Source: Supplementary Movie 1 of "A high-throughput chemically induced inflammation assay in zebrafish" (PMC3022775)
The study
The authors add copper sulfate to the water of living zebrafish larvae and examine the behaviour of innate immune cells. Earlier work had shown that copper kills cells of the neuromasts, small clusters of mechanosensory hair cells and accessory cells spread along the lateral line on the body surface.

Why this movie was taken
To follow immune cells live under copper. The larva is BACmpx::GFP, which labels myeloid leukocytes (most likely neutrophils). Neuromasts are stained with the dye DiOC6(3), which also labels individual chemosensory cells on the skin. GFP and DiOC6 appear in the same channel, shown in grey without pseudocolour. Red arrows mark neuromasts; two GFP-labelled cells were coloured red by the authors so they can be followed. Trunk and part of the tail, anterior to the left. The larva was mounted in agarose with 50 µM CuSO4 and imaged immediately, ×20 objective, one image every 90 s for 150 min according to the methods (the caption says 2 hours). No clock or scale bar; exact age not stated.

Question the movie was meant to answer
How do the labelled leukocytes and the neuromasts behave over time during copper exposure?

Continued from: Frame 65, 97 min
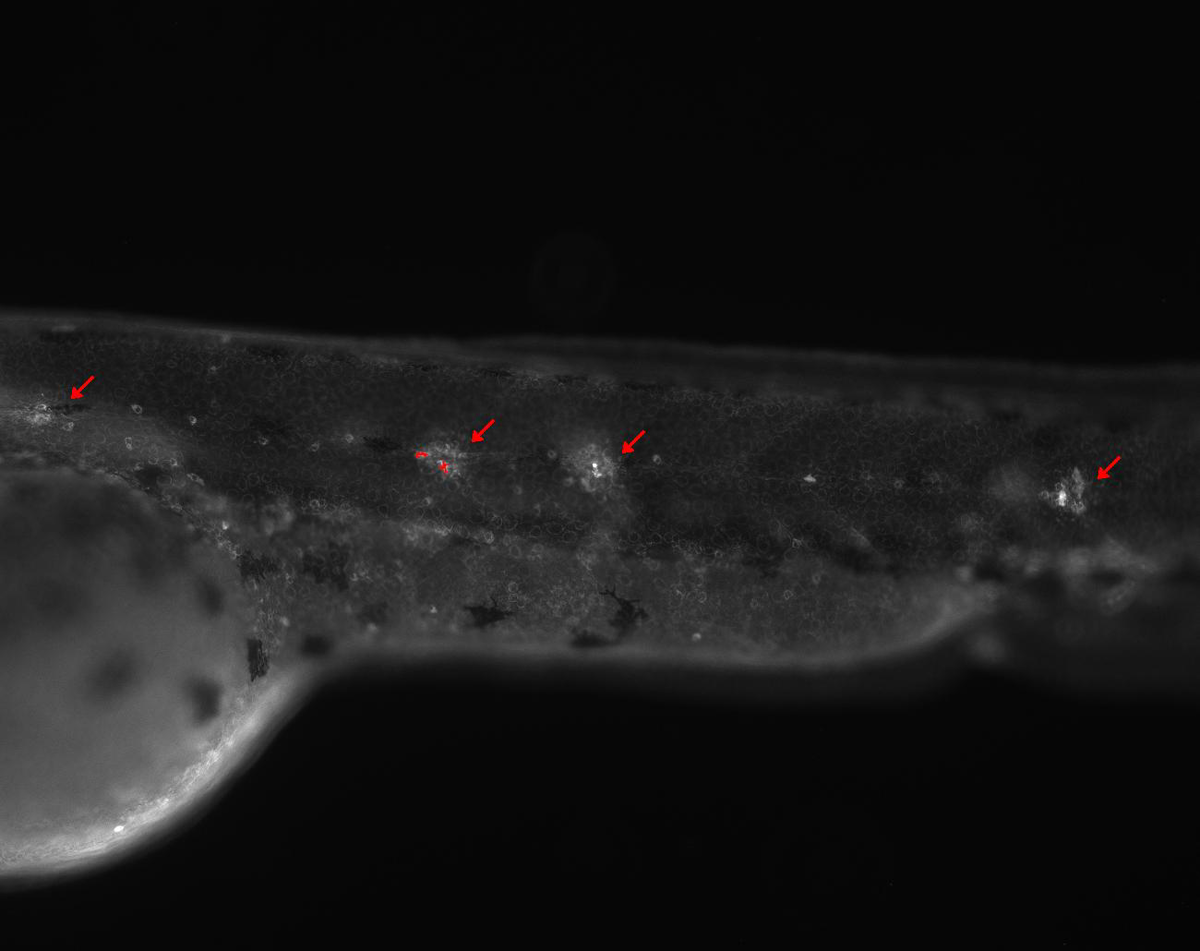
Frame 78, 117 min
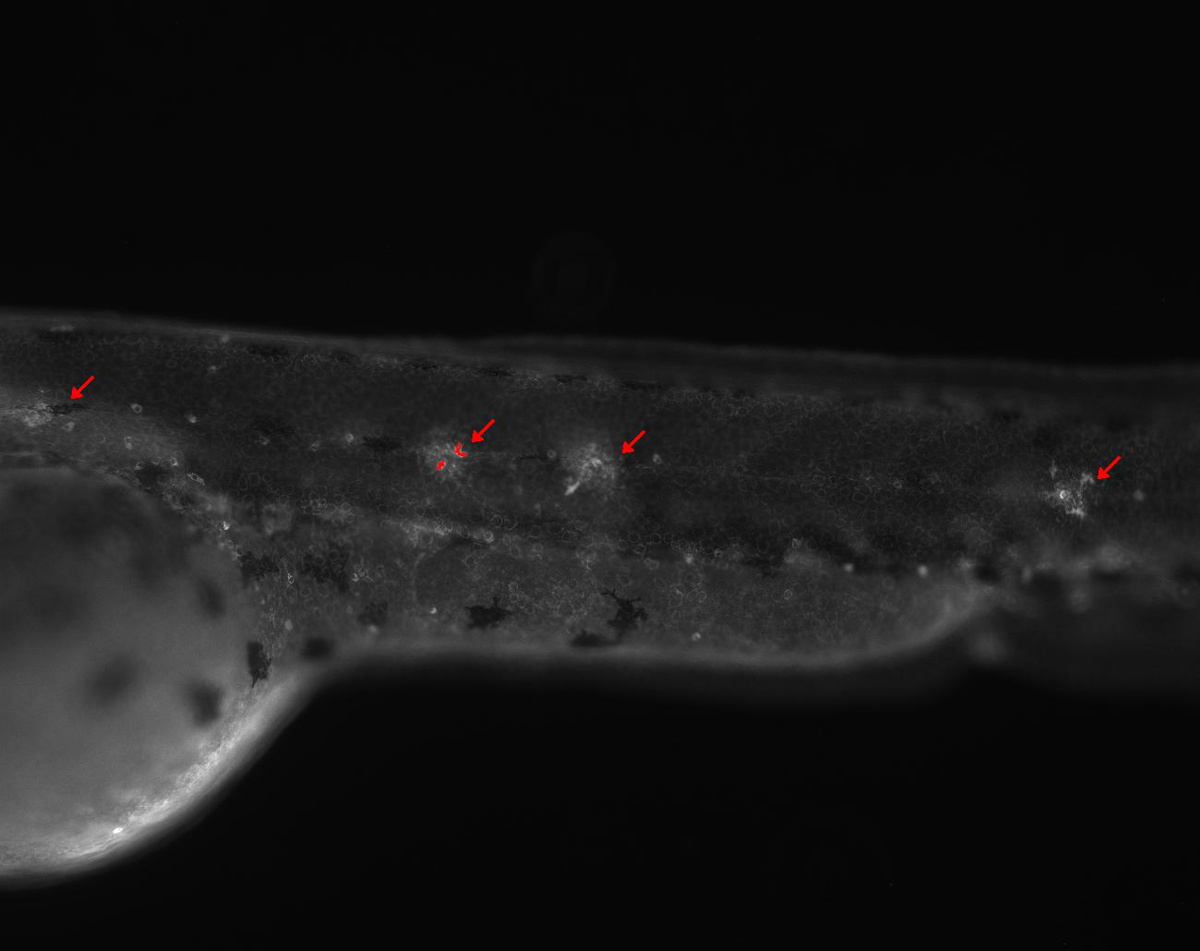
The leukocytes stay engaged with the injured neuromasts two hours into copper, but they repeatedly search beyond the edges. One tracked cell moves clear of the anterior margin at 98 to 102 min and is back inside by 105 min, while the other slips just past the ventral margin at 105 to 108 min. They then close together near the centre at 111 to 114 min and separate again, one to the dorsal-posterior side. Such returns suggest that a local cue or adhesion still holds them.

The second mid-trunk neuromast shows two bright bodies at 105 to 111 min; one stretches ventrally and anteriorly past the margin by 114 to 117 min, either probing or starting to exit, while the other stays inside. From the posterior neuromast, a slender body separates at about 102 to 105 min and travels posteriorly by about one neuromast width, rounding up by 117 min. At 115 to 117 min the bodies still at that organ fan out to its dorsal and ventral edges, and one now lies just outside dorsally, so this single organ holds several probable leukocytes. Whether these are exits or search loops is open; reverse migration away from inflamed tissue is known from zebrafish wounds (PMC4661044).

The midline spindle cell blurs and drops out of view at about 111 min, after shuttling between organs for more than an hour without entering either. The neuromasts remain granular, with no clear clearance.

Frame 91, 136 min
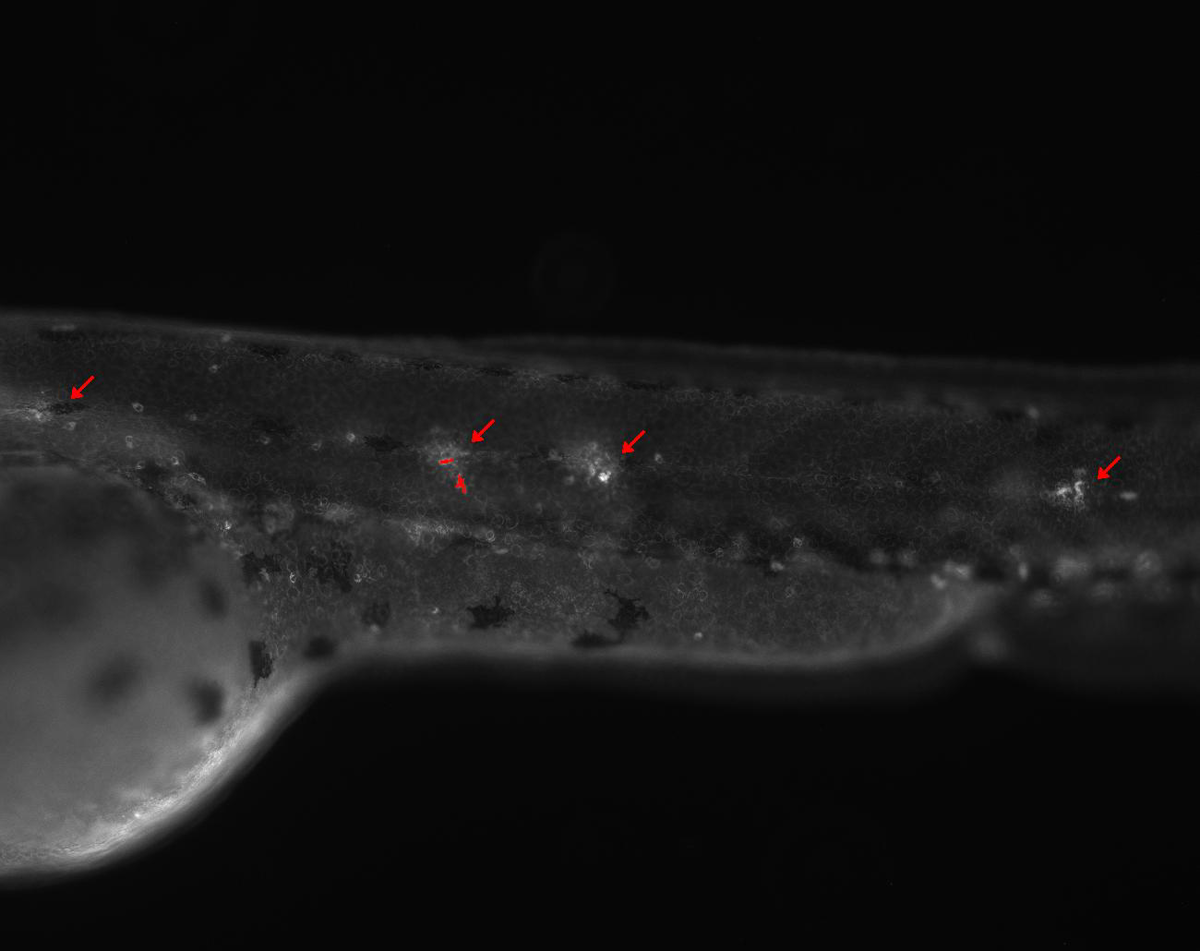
The leukocytes are now trafficking both into and out of the injured neuromasts, so retention looks reversible. One tracked cell crosses the first neuromast's ventral margin around 130 min, one more of several excursions, and remains just outside to 136 min, while its companion elongates inside.

The posterior neuromast releases cells in three directions, with different outcomes. One probable leukocyte leaves dorsally and slightly anteriorly and keeps going, almost two neuromast widths by 136 min. A second shoots out ventrally at 118 min, bends back and touches the ventral-posterior edge again at 124 to 127 min. The one that had gone posteriorly returns to the edge by 121 to 127 min, and one moves out posteriorly again from about 132 min. At the second mid-trunk neuromast the stretched cell waits just outside the anterior-ventral margin until about 126 min, then re-enters and compacts, so it was probing. In the most anterior neuromast a bright patch still shifts about.

One sustained departure among several loops suggests a patchy or weakening cue rather than a general exodus. Along the ventral border of the flank, over the posterior yolk extension and into the tail, bright motile spots become more numerous, from about 10 to 13 early in the movie to 18 or 19 at 132 to 136 min. This could be haematopoietic mobilisation, although a focus shift could reveal deeper cells. The neuromasts stay granular, without clear clearance.

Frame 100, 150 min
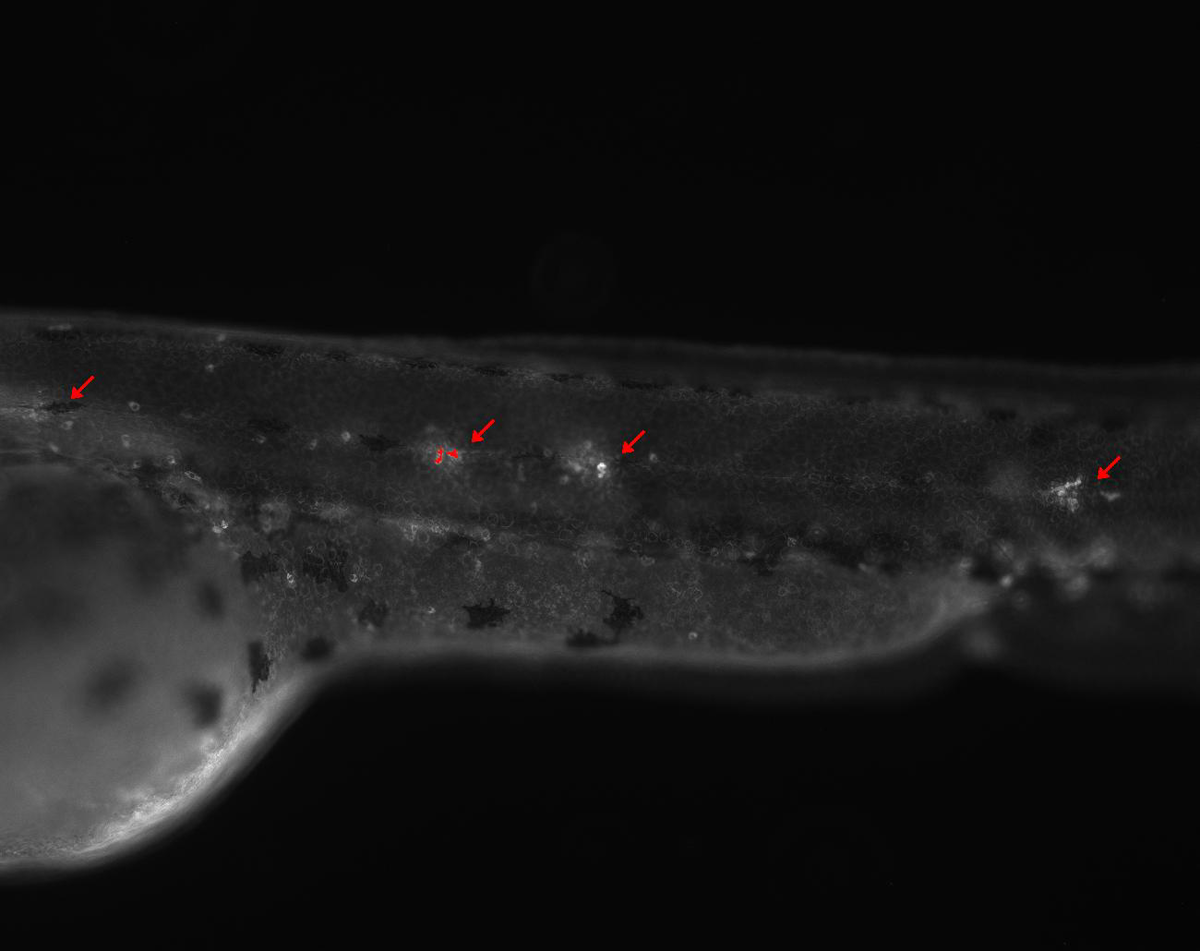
The injured first mid-trunk neuromast still holds its leukocytes at 150 min, so the tracked cell's exit at 136 min was another search loop, not a departure. It is back inside by 138 to 139 min, packs against its companion at 141 min, then separates again. By 150 min one cell is hooked and the other compact, so both remain motile after more than 100 min of near-continuous residence. Such fast re-entry suggests a cue or adhesion still acts locally.

The other organs differ. At the second mid-trunk neuromast the probable leukocyte elongates around 145 min and shortens again inside. At the posterior neuromast the body outside the posterior edge stays about one neuromast width away until 145 min, then comes part of the way back, while the dorsal leaver lingers as a blurred spot near the dorsal trunk until about 148 min and does not return. From the most anterior neuromast a bright body slips out ventrally at 144 to 147 min and travels more than half a neuromast width toward the yolk by 150 min, so cells can still leave. A bright cell on the yolk extension crawls anteriorly and dorsally to the yolk margin and stops beside a stationary bright spot, a patrolling route that reaches no neuromast.

Bright spots along the ventral border now blur and become fewer, weakening the mobilisation idea. The stain of the three more anterior neuromasts has fallen to about half or less of its starting level, and the most anterior is barely distinct, yet no orderly clearance is seen. This movie shows recruitment and dynamic retention, but not clearance or repair.

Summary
Copper in the water injures the exposed neuromasts, and mpx-positive leukocytes, most likely neutrophils, then crawl to them, presumably guided by local damage signals. At 0 min the neuromasts are compact and neither tracked leukocyte is near one. Both move dorsally by 9 min. The leader reaches the anterior mid-trunk neuromast at 21 min, when that organ already shows dark gaps between its stained strands, and the follower is inside by 42 to 44 min. Untracked probable leukocytes respond just as early: two join the posterior neuromast at about 12 to 14 and 20 to 21 min and more at 45 and 61 min; a bright body moves inside the second mid-trunk neuromast from at least 14 min, with a further cell entering at 82 to 83 min; and one leaves and re-enters the most anterior neuromast between 79 and 95 min.

The tracked cells remain motile inside their organ, meeting, separating and repeatedly making short excursions, and both are there at 150 min. At the posterior neuromast, bodies go out dorsally, ventrally and posteriorly from 102 to 136 min; some return, while one keeps going. A probable leukocyte leaves the most anterior organ after 144 min. The neuromasts spread, become granular and lose stain without orderly clearance. Injury therefore precedes or overlaps recruitment, followed by dynamic, leaky retention.

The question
The movie answers the question partly. It clearly shows leukocyte behaviour: two cells start away from neuromasts (0 min), one arrives (21 min), and both remain active inside the same organ (77, 117 and 150 min). Mobile bright bodies at the other three neuromasts suggest a response along the whole visible line, but the shared channel leaves their identity uncertain. The neuromasts change from compact to gapped and granular (0 to 21 min), widen by roughly 20 to 45% in mid-trunk (by 38 min) and later fade, consistent with copper injury. Individual hair-cell death, phagocytosis and the attracting signal are not resolved. This movie contains no untreated larva, so copper cannot be separated here from staining, illumination or mounting. In other work, untreated mpx-labelled larvae kept most labelled cells in the ventral myotomes, while copper-treated ones showed clusters matching the neuromasts and rounded, fragmented hair cells (PMC5983416), which supports copper as the cause.

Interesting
Many single stained cells over the yolk extension disappear between 0 and 21 min, while the neuromasts stay visible. Ionocytes or chemosensory cells may lose membrane potential or die early. The fading is clear, its cause uncertain; test with ionocyte reporters, a death dye and copper-free imaging.

Some dark, branched patches, probably melanophores, become more extensive: one over the posterior yolk extension more than doubles in dark area between 9 and 117 min, and one beside the most anterior neuromast enlarges by 38 min, but others do not. Pigment may disperse in response to stress, copper or lighting, although focus and the fading background also affect contrast. I am moderately sure of the identity, less so of dispersal; test with brightfield imaging with and without copper.

A spindle-shaped bright cell shuttles along the flank midline, between the second mid-trunk and posterior neuromasts, for more than an hour until about 111 min without joining either, while other cells enter within minutes. Leukocytes may differ in readiness, or a cell midway may receive balanced cues or follow the lateral-line nerve as a track. Its path is clear, the reason speculative; test with separate hair-cell, nerve and leukocyte colours, a hydrogen peroxide sensor and local hair-cell ablation.

